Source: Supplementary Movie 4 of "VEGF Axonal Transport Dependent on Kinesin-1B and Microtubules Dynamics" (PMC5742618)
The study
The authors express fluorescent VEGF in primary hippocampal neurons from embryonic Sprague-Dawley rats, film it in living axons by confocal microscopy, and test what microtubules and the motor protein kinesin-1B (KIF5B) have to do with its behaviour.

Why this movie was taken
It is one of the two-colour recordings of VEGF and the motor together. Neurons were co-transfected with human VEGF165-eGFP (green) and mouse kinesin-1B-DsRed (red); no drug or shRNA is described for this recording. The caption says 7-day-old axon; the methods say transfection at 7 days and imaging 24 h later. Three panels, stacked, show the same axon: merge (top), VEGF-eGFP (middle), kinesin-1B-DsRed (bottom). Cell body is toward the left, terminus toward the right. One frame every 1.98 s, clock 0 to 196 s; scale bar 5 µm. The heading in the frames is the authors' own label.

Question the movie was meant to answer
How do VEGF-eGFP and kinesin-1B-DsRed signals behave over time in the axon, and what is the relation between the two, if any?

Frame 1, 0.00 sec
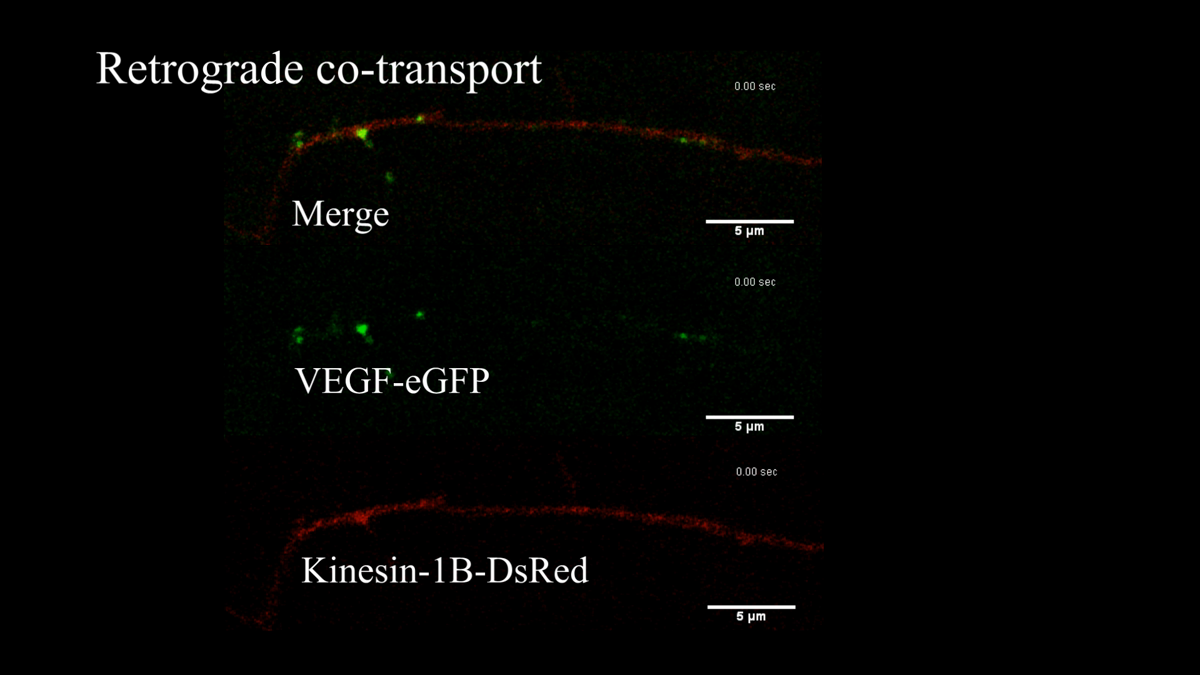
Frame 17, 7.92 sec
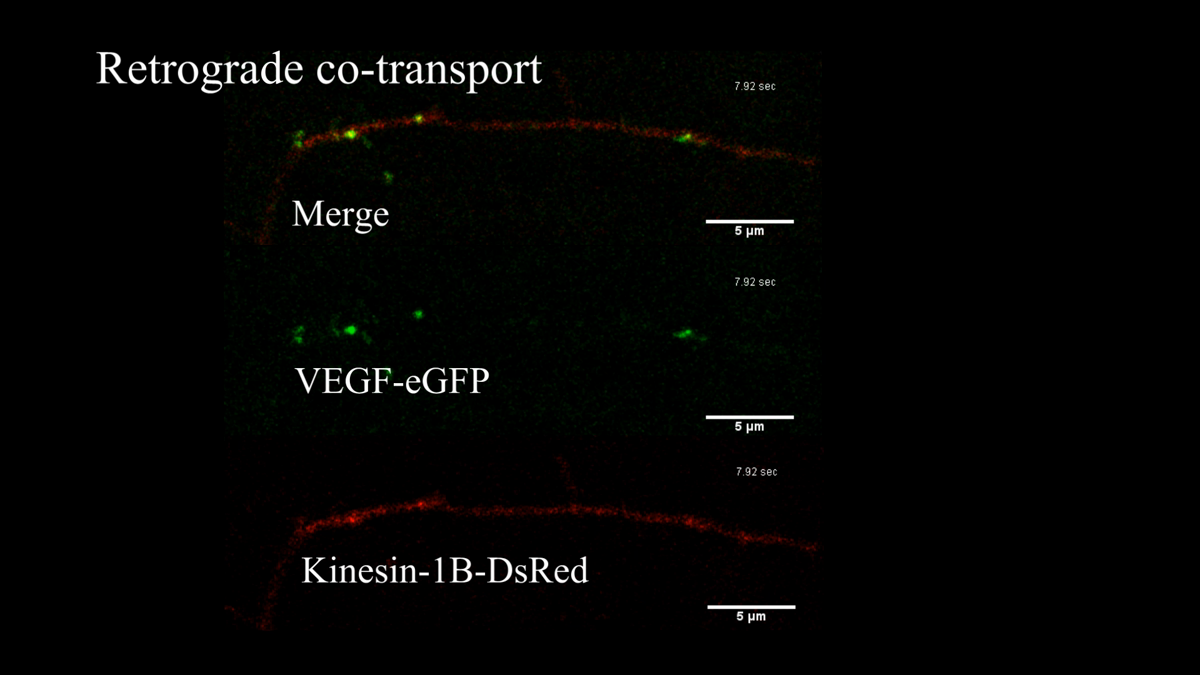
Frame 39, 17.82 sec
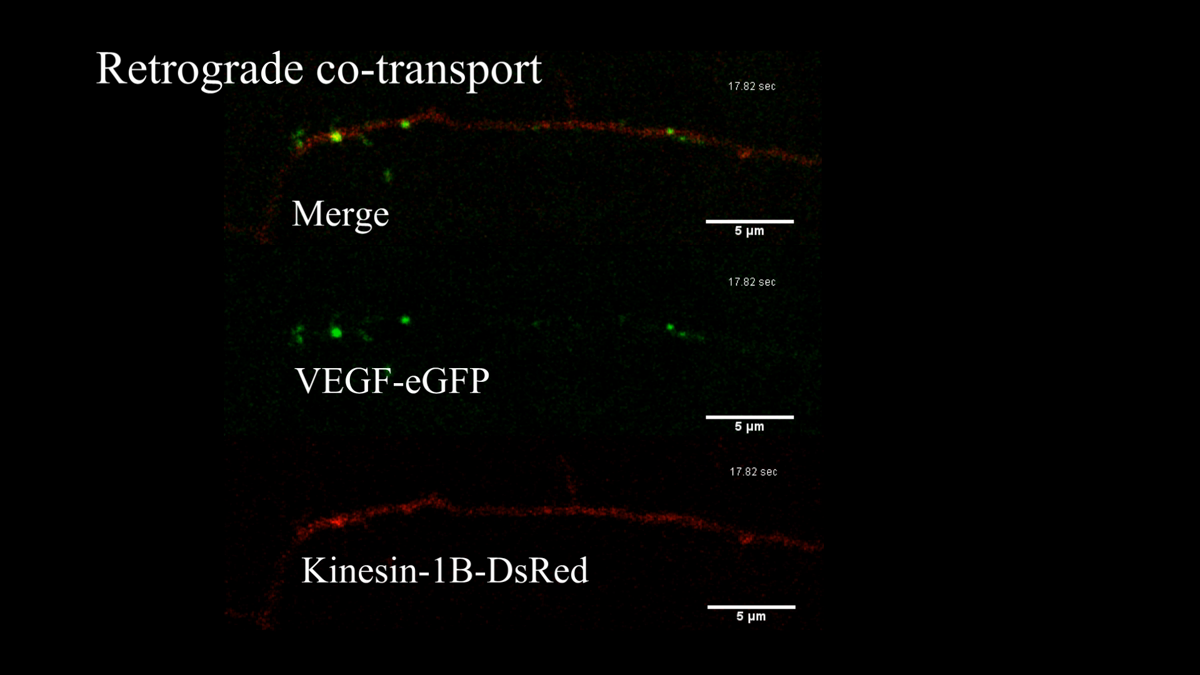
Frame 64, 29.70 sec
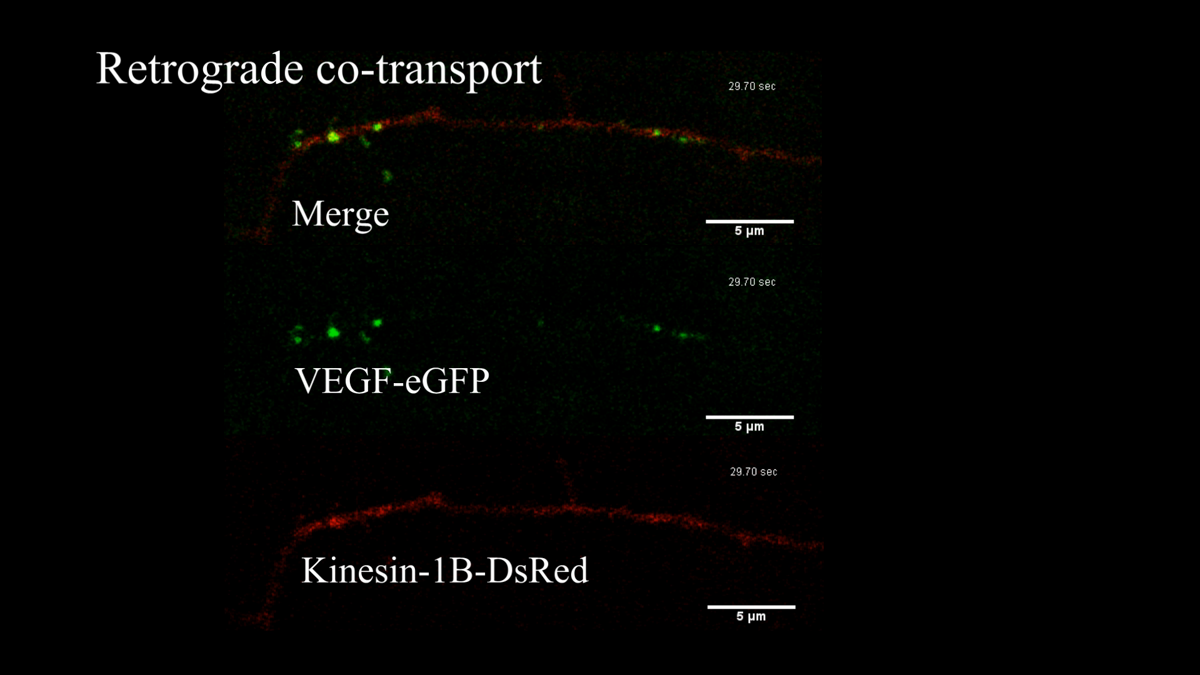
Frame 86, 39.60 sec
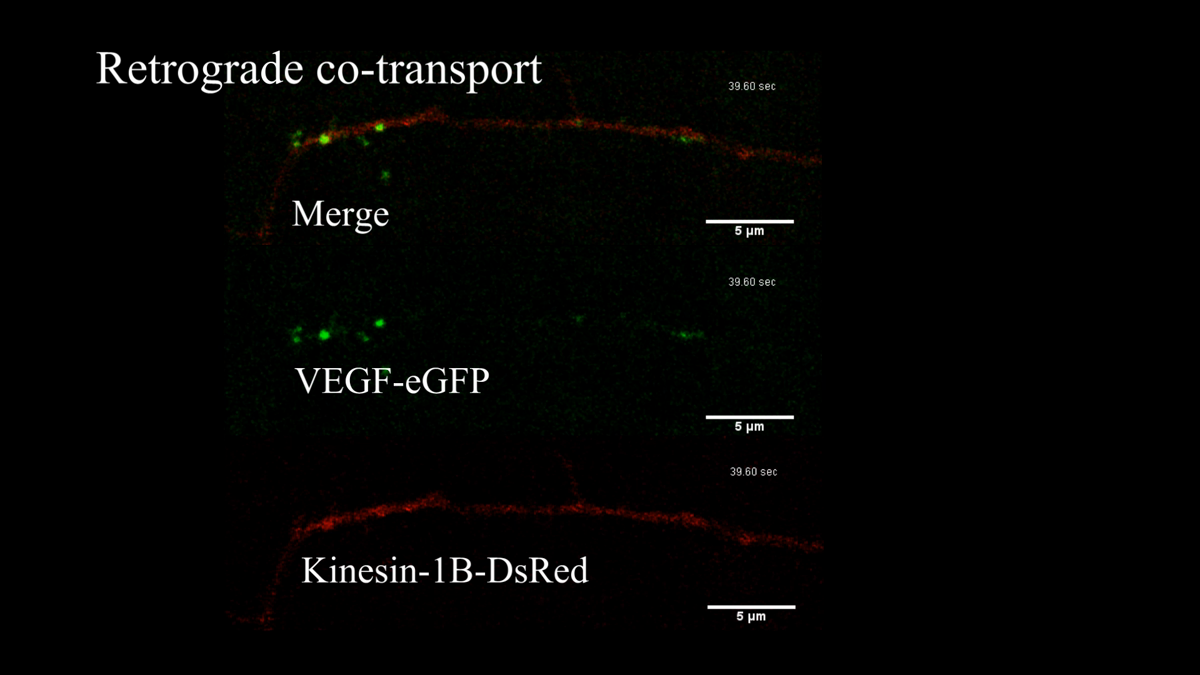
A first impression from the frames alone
Retrograde speed may fall as kinesin-1B load rises. Seen: the clearest kinesin-1B enrichments sit on slow or stalled carriers (the originally brightest one, mostly under 0.1 µm/s; the second carrier during its long stall; the terminus carrier at 139-150 s, about 0.15-0.25 µm/s). The fast sustained runs at 105-123 s and 168-182 s show only traces that bleed-through could explain. The second carrier's DsRed spot sharpens while it is parked and is weaker during its 0.5 µm/s burst. The terminus carrier has a distinct DsRed rise while slow and none during its later run. Established: opposing kinesin can slow dynein-driven cargo in axons. Inference: bound kinesin could act as a brake, and losing or inactivating it could release a fast run. A counterexample is the distal carrier, which kept a weak DsRed rise up to about 38 s while reaching roughly 0.5 µm/s or more. Motion blur and any delay between channels also dilute DsRed on fast cargo.

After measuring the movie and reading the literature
Faster VEGF carriers show little kinesin loss
In three trackable VEGF carriers moving toward the cell body in one axon, the red kinesin signal per unit of green is 0-20% lower during fast runs, depending on how widely it is collected, and not halved, so the movie does not support kinesin as a strong brake.

VEGF-eGFP carriers in this axon travel toward the cell body in pauses and bursts. The first reader suggested that carriers with more kinesin-1B go slower and lose kinesin before a fast run.

The file holds 100 acquisitions. I straightened the axon and tracked four carriers. Three could be used for speed; the brightest has capped green.

The evidence against a simple dismissal comes first. In a tight window of ±0.17 µm, red per green is about 20% lower on fast frames, in 3 of 3 carriers. The second carrier's first burst is low, a deficit that placebo tracks reach in 2.2% of overlapping trials. In a small round aperture, 3 of 5 fast segments carry no more red than four green spots, so crosstalk could account for their peaks. These support the reader's description in part.

The fall is not large, however. With windows of ±0.28 µm or more, fast frames keep 0.89-1.02 of the slow ratio, and all eight intervals include 1. Three backgrounds give 0.90-0.94. A halving lies outside these intervals; an injected halving was recovered in the right direction in 12 of 12 trials, though modelled power is 0.69-0.95. A fall of up to about 30% remains possible. The distal carrier keeps its integrated red on its run (241±26 against 265±33), and the second carrier's second burst has no less than its stall; the terminus carrier loses both red and green.

The window matters because red spreads to the trailing side on fast frames. A delay between channels, motion, or motors at the rear would all do this, and the movie cannot tell them apart. Brightness adds to the impression: red follows green in 3 of 4 carriers, though not in the distal one. Accelerations have three frames per bin and do not settle order.

The paper never plots load against speed. It reports slow retrograde co-transport, 0.10 µm/s on average against 0.48 for all retrograde VEGF, and its kymograph of this movie draws the second carrier and most of the fast run as VEGF only. Its knockdown slows retrograde VEGF, which a simple brake would not predict. KIF5B opposing dynein is already proposed from rear positioning on Rab6 vesicles (PMC7710357).

Seen: no halving of the ratio in three carriers of one axon. Untested: cause, bleed-through, and other axons. The only other two-colour movie is anterograde.

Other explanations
1. Kinesin load brakes retrograde runs, lost before a run (the reader). For: tight-window fall of about 20% in 3 of 3 carriers; C2 burst 1. Against: no halving; before 5 accelerations the ratio fell at onset in only 1 of 5 (C2, 17 s) with the all-time background and in 2 of 5 clearly (C2 17 s, C3 31 s) with flank background, 3 frames per bin; KIF5B shRNA lowers retrograde speed from 0.86 to 0.26 µm/s, which a simple brake would not predict. About 8%.

2. Most red on carriers is crosstalk. For: 3 of 5 fast segments match spot values in a small aperture; near-zero mean lag. Against: ratios range from 0.23 to 1.20 among objects, and C2 burst 2, C3 early run and slow C4 (0.53) exceed the spots. Spots may themselves carry kinesin and wide-window values there were unusable. About 15%.

3. KIF5B sits at the rear of retrograde cargo, giving trailing red without loss, as in PMC7710357. For: direction of the asymmetry. Against: the offset here (about 0.3-0.5 µm wing) is far larger than the about 34 nm reported there; a short channel delay gives the same picture. About 5%.

4. Channel delay or blur: I first rejected this, wrongly. The peak lag is at most 0.06 µm, but the trailing wing on fast frames fits it. It is part of the best explanation.

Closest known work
Nearest opened: PMC5742618 (source, passages and Figs 4-5): retrograde co-transported puncta are slow as a class; it does not give load against speed within a carrier. Left as new here: only a within-carrier measurement in three carriers, which finds no large change.
PMC7710357 (opened, passages): KIF5B shifts to the rear of Rab6 vesicles moving to minus ends and may hinder dynein; same idea, HeLa cells, position instead of amount.
PMC11423817 (abstract and passages opened): C. elegans dense core vesicles; klc-1 mutant has faster retrograde transport, unc-116 impairs both directions; genetic, no motor imaging against speed.
PMC9802684 (opened, passages): uninhibited kinesin-1 lowers frequency but not speed of dynein-driven early endosomes, and both on secretory vesicles; fungal.
PMC11130734 (opened, passages): motor sets on isolated phagosomes and their motility in vitro.
PMC9545524 and PMC5132087: search openings only, not opened.

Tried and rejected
Load error. Registration with labels in the window, redone. ±25-frame background left C1 undefined. Pooled fast/slow ratio across carriers replaced by carrier-normalised ratios with bootstrap. Flank background is unreliable near C1 and static spots. Wide-window crosstalk at static spots gave negative or absurd values and was not used. My first statement that blur and delay do not matter was withdrawn after a check. Threshold change: 0.2 and 0.3 µm/s give 1.00-1.14 and 0.86-0.91 at ±0.62 µm, so the result leans slightly lower at the highest speeds.

